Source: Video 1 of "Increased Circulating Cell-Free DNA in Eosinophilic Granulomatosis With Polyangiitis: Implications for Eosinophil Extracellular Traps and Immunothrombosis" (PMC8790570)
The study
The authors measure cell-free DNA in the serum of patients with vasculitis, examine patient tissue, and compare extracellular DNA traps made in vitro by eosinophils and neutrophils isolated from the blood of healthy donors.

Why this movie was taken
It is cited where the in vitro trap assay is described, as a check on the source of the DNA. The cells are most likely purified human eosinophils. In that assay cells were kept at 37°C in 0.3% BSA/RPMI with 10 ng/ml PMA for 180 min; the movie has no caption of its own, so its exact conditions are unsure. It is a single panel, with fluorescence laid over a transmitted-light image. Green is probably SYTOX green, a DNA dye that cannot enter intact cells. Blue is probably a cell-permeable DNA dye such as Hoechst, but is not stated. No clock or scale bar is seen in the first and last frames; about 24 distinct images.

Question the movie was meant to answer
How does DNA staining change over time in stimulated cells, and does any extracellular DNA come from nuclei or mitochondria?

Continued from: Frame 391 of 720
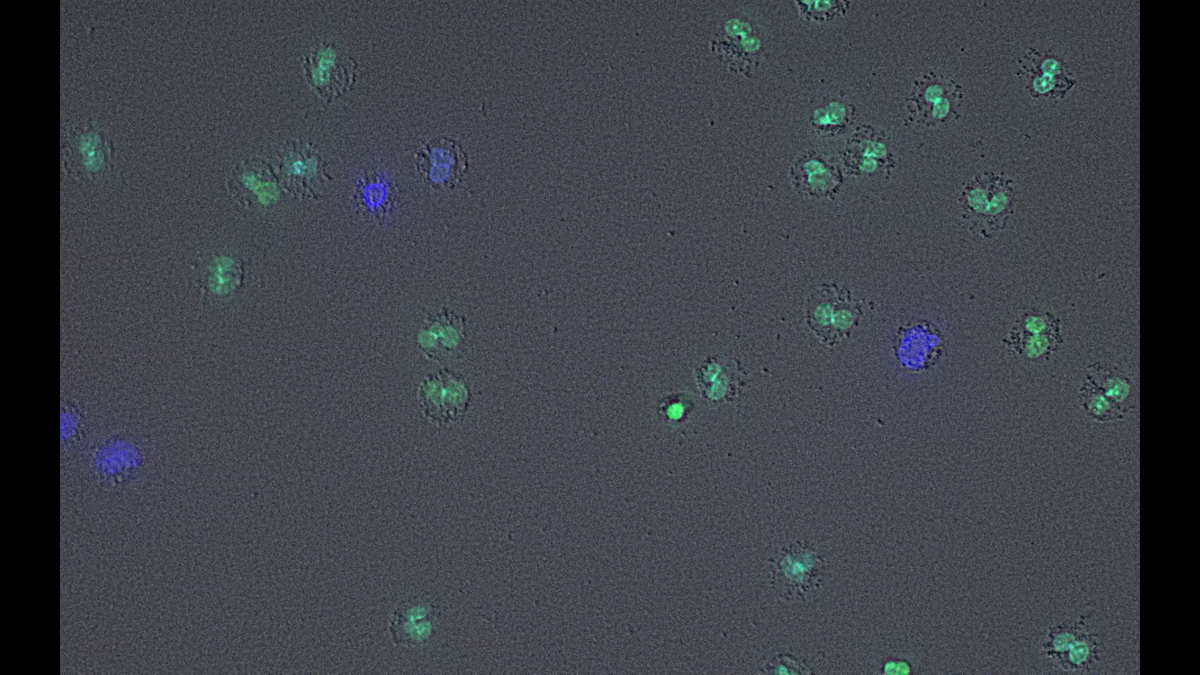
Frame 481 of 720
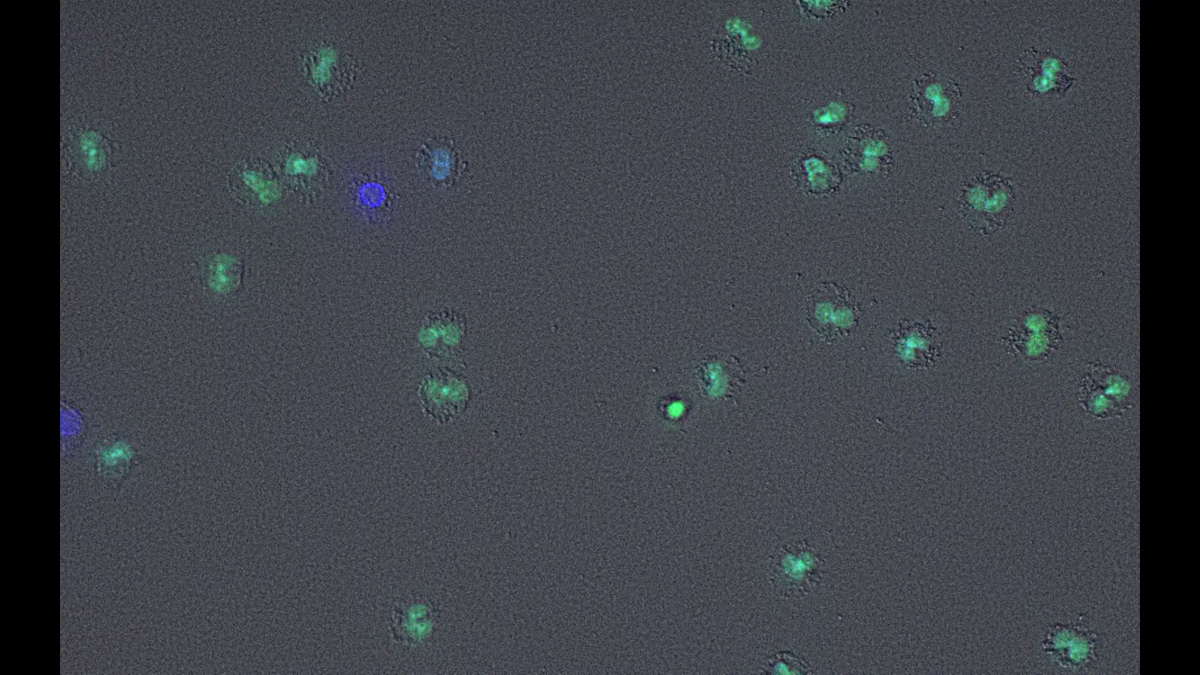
The last swollen eosinophils are rupturing, and the response is nearly exhausted. Two that excluded SYTOX lyse early in the interval: each broad, Hoechst-rich nucleus collapses to small lobes around a bright SYTOX-positive centre, while granules are left as a ragged ring. Little changes in them afterwards, so rupture and contraction are fast and the remnant is stable.

The pale swollen cell behaves differently. Its SYTOX signal more than doubles in steady steps and reaches under half that of its neighbours, while its two lobes shrink by roughly a quarter and the granules stay in a ring. A slow leak through a small membrane defect would explain this. Contraction without scattered granules also suggests that lost pressure, or ions and proteins entering through the leak, can compact the chromatin.

One compact nucleus persists, now a rounder, slightly wider ring, so this cell may have responded weakly so far; another SYTOX-negative cell, with a swollen nucleus, sits at the edge of view.

In older remnants, bridges and granules blur together across the field, so this is a focus change rather than chromatin relaxing. Their DNA remains lobed and nuclear, with no visible web or separate mitochondrial signal.

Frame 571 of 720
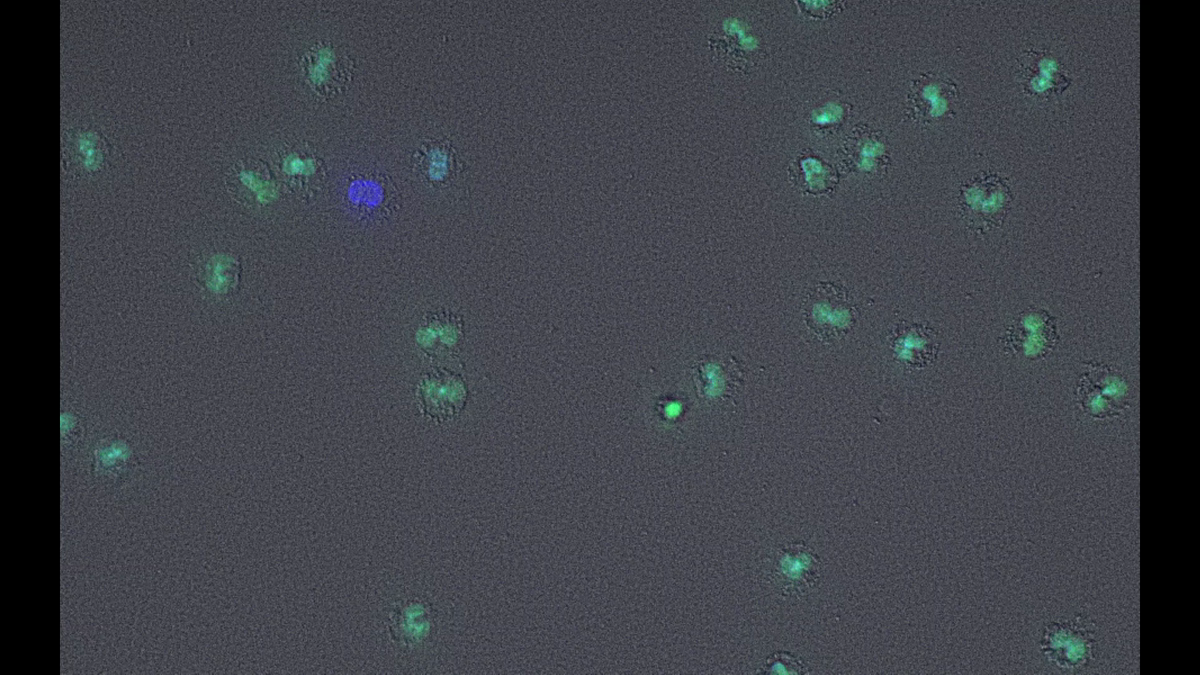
The response has nearly run out: one late eosinophil ruptures, and the last SYTOX-negative one in view only now reshapes its nucleus. The cell at the edge of view goes early in the interval, its broad Hoechst-stained nucleus giving way to smaller SYTOX-positive material that then stays put, another case of fast rupture followed by a stable remnant.

The persistent ring-like nucleus widens and then shows two joined lobes with mottled interiors and bright rims. My suggestion that this cell barely responded may be wrong: it could be entering the swelling phase late. However, its Hoechst stays bright and the nucleus grows only modestly, so the packed lobes may simply be separating.

The pale cell gains SYTOX only slightly and keeps its granules in place, still consistent with a slow leak. Elsewhere, SYTOX-positive DNA remains lobed beside its granules, so prolonged exposure has not turned it into visible webs, and no separate mitochondrial signal appears.

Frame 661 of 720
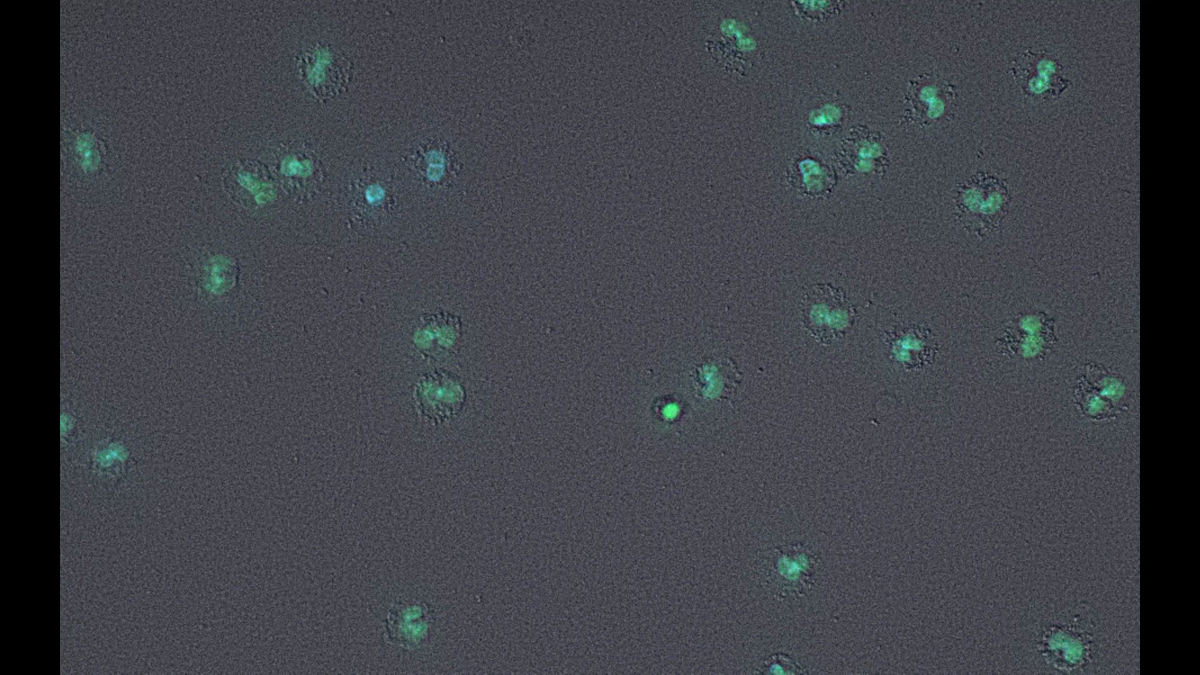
The last SYTOX-excluding eosinophil in view has now ruptured, so every visible nucleus is accessible to the dye. Its two joined lobes first round into a less clearly divided nucleus that stays Hoechst-bright but loses its bright rim. Then, late in the interval, Hoechst drops sharply, the granules scatter, and the DNA contracts to less than half its area as one small body carrying both dyes. This cell was delayed, not unresponsive. Its nucleus had reached only about twice its compact area, against more than three times in most others, and grew no further, so extensive chromatin expansion may not be required for membrane failure. Its single round remnant could mean that less decondensed chromatin collapses further, or that one lobe lies over the other.

The slowly leaking cell keeps gaining SYTOX while Hoechst fades a little; its lobes and the band between them hold their size and place, so only dye exchange is continuing there.

The other remnants hold their lobed form beside their granules. The exposed DNA is therefore traceable to nuclei, but exposure alone has not produced visible webs, and no separate mitochondrial signal appears; neither dye would identify mitochondrial DNA by itself.

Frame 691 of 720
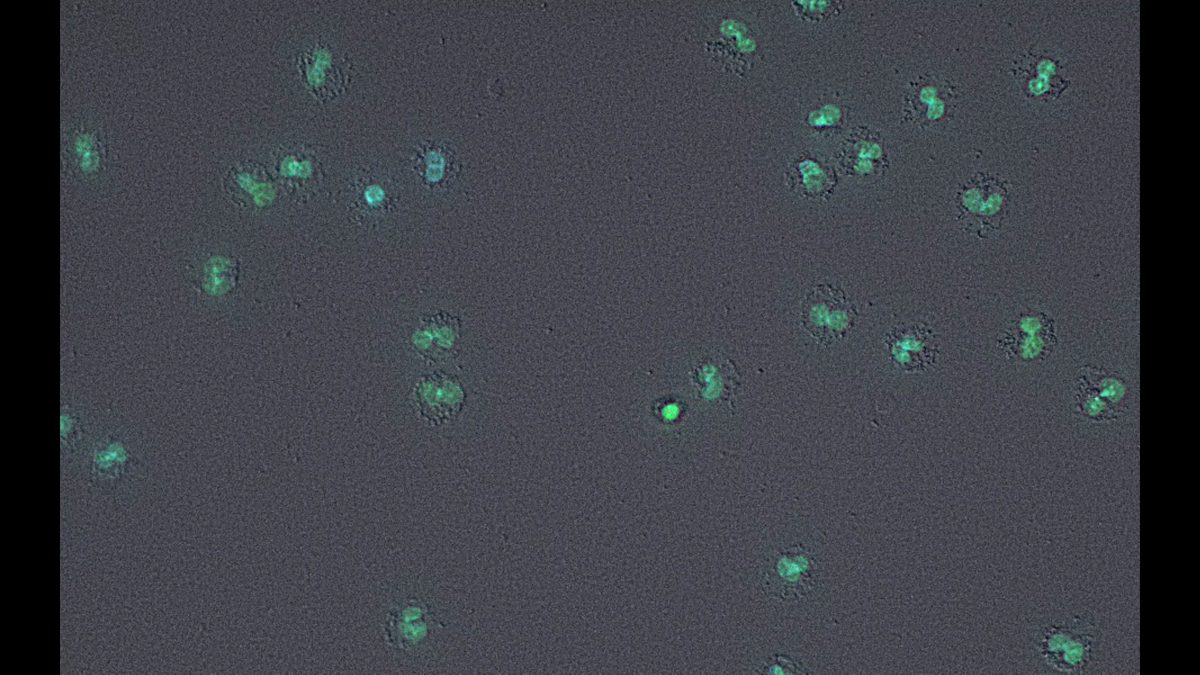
The eosinophils have reached a stable end state: no intact nucleus is left in view to rupture, and only dye exchange continues in the latest cells. In the last one to lyse, the single round DNA body keeps its size but shifts further toward SYTOX, with a brighter edge on one side. Contraction was therefore confined to rupture, while SYTOX loading or Hoechst loss goes on afterwards. The slowly leaking cell shifts only slightly, if at all, and keeps its two lobes and the band between them.

In many older remnants, lobes, bridges and granules look crisper all at once, which is a return toward focus rather than a chromatin change.

The granule rings and nuclear remnants otherwise hold their places, and the faint SYTOX glow close around them has not spread since shortly after lysis. Something, perhaps residual lamina or bound cationic granule proteins, probably keeps the chromatin together; the low protease content of eosinophils, which spares their chromatin from digestion [PMC6193060], may help. The SYTOX-accessible DNA is nuclear in form and origin, but no spreading web or separate mitochondrial signal is visible.

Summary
These cells, most likely human eosinophils, die by a stepwise lytic programme that exposes nuclear DNA. PMA, if present, would activate protein kinase C and, in other work, the NADPH oxidase. With no clock, times are frame numbers, and a new image comes only every 30 frames. At frame 1 the nuclei are bilobed and exclude SYTOX. By frame 91 most have drawn into compact, bright-rimmed bodies, and by frame 151 about eleven have swollen, many as two distinct lobes. Packing of lobes therefore explains at least some of the apparent fusion. Swelling takes the nucleus to roughly three to four times its compact area, and Hoechst then keeps rising until rupture. Membrane failure begins in swollen cells between frames 151 and 211 and sweeps through the population by 271. At rupture, granules scatter into a ragged ring, Hoechst falls, the nucleus contracts to a little under half its swollen area and SYTOX loads. About seven cells exclude SYTOX or hold only a trace at 361 and two exclude it at 481, apart from one slowly leaking cell; the last ruptures shortly before 661. By 691 every visible nucleus is SYTOX-accessible, mostly still lobed beside its granules. One small dense cell, SYTOX-positive since frame 31, never followed this sequence and probably arrived dying.

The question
The movie answers partly. DNA staining changes clearly: Hoechst-stained nuclei compact, swell (from frames 91–151), then become SYTOX-positive (mostly frames 211–481). The accessible DNA can be traced to nuclei, because its lobes persist through lysis (frames 301, 481 and 691). True extracellular release is not shown: no web appears, the faint SYTOX glow around remnants stops spreading soon after lysis, and the one nucleus lying beside its granules was already eccentric before rupture. The only separate extracellular signal is a faint SYTOX streak of unknown source on a drifting, anucleate remnant (frames 91–151). Mitochondrial DNA is not excluded. Neither dye distinguishes the two genomes, and mitochondrial DNA is under 1% of cellular DNA [PMC6193060], so it could be too dim. An unstimulated control and a mitochondrial marker are missing.

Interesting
First, swollen chromatin contracts at rupture instead of spreading, then stays the same size while SYTOX goes on loading (frames 271–301 and later). Cationic granule proteins, lost pressure or surviving lamina might hold it together. In neutrophils, by contrast, chromatin swelling is thought to burst the cell and drive trap release [PMC6138659]. I am confident of the contraction, not the cause. Lamin imaging, heparin to compete for cationic proteins, or osmotic lysis of unstimulated cells could separate these.

Second, Hoechst rose in swollen nuclei before rupture (frames 151–241), and in two cells it then fell while SYTOX was only a trace (frames 331–361). Opened chromatin may bind more dye, and DNA may lose it at rupture; dye competition is not the whole explanation. My confidence is moderate, since only two cells show the early fall. Faster imaging, single-dye controls and a tagged histone would test it.

Third, timing and route vary: one cell leaked slowly, contracting its nucleus without scattering its granules (frames 361–691), and the last lysed after its nucleus had only doubled in area. Swelling and lysis may be partly separable. My confidence is low, with one cell each. Tracking many cells with an oxidase reporter, with and without oxidase or PAD4 inhibitors, would test this.

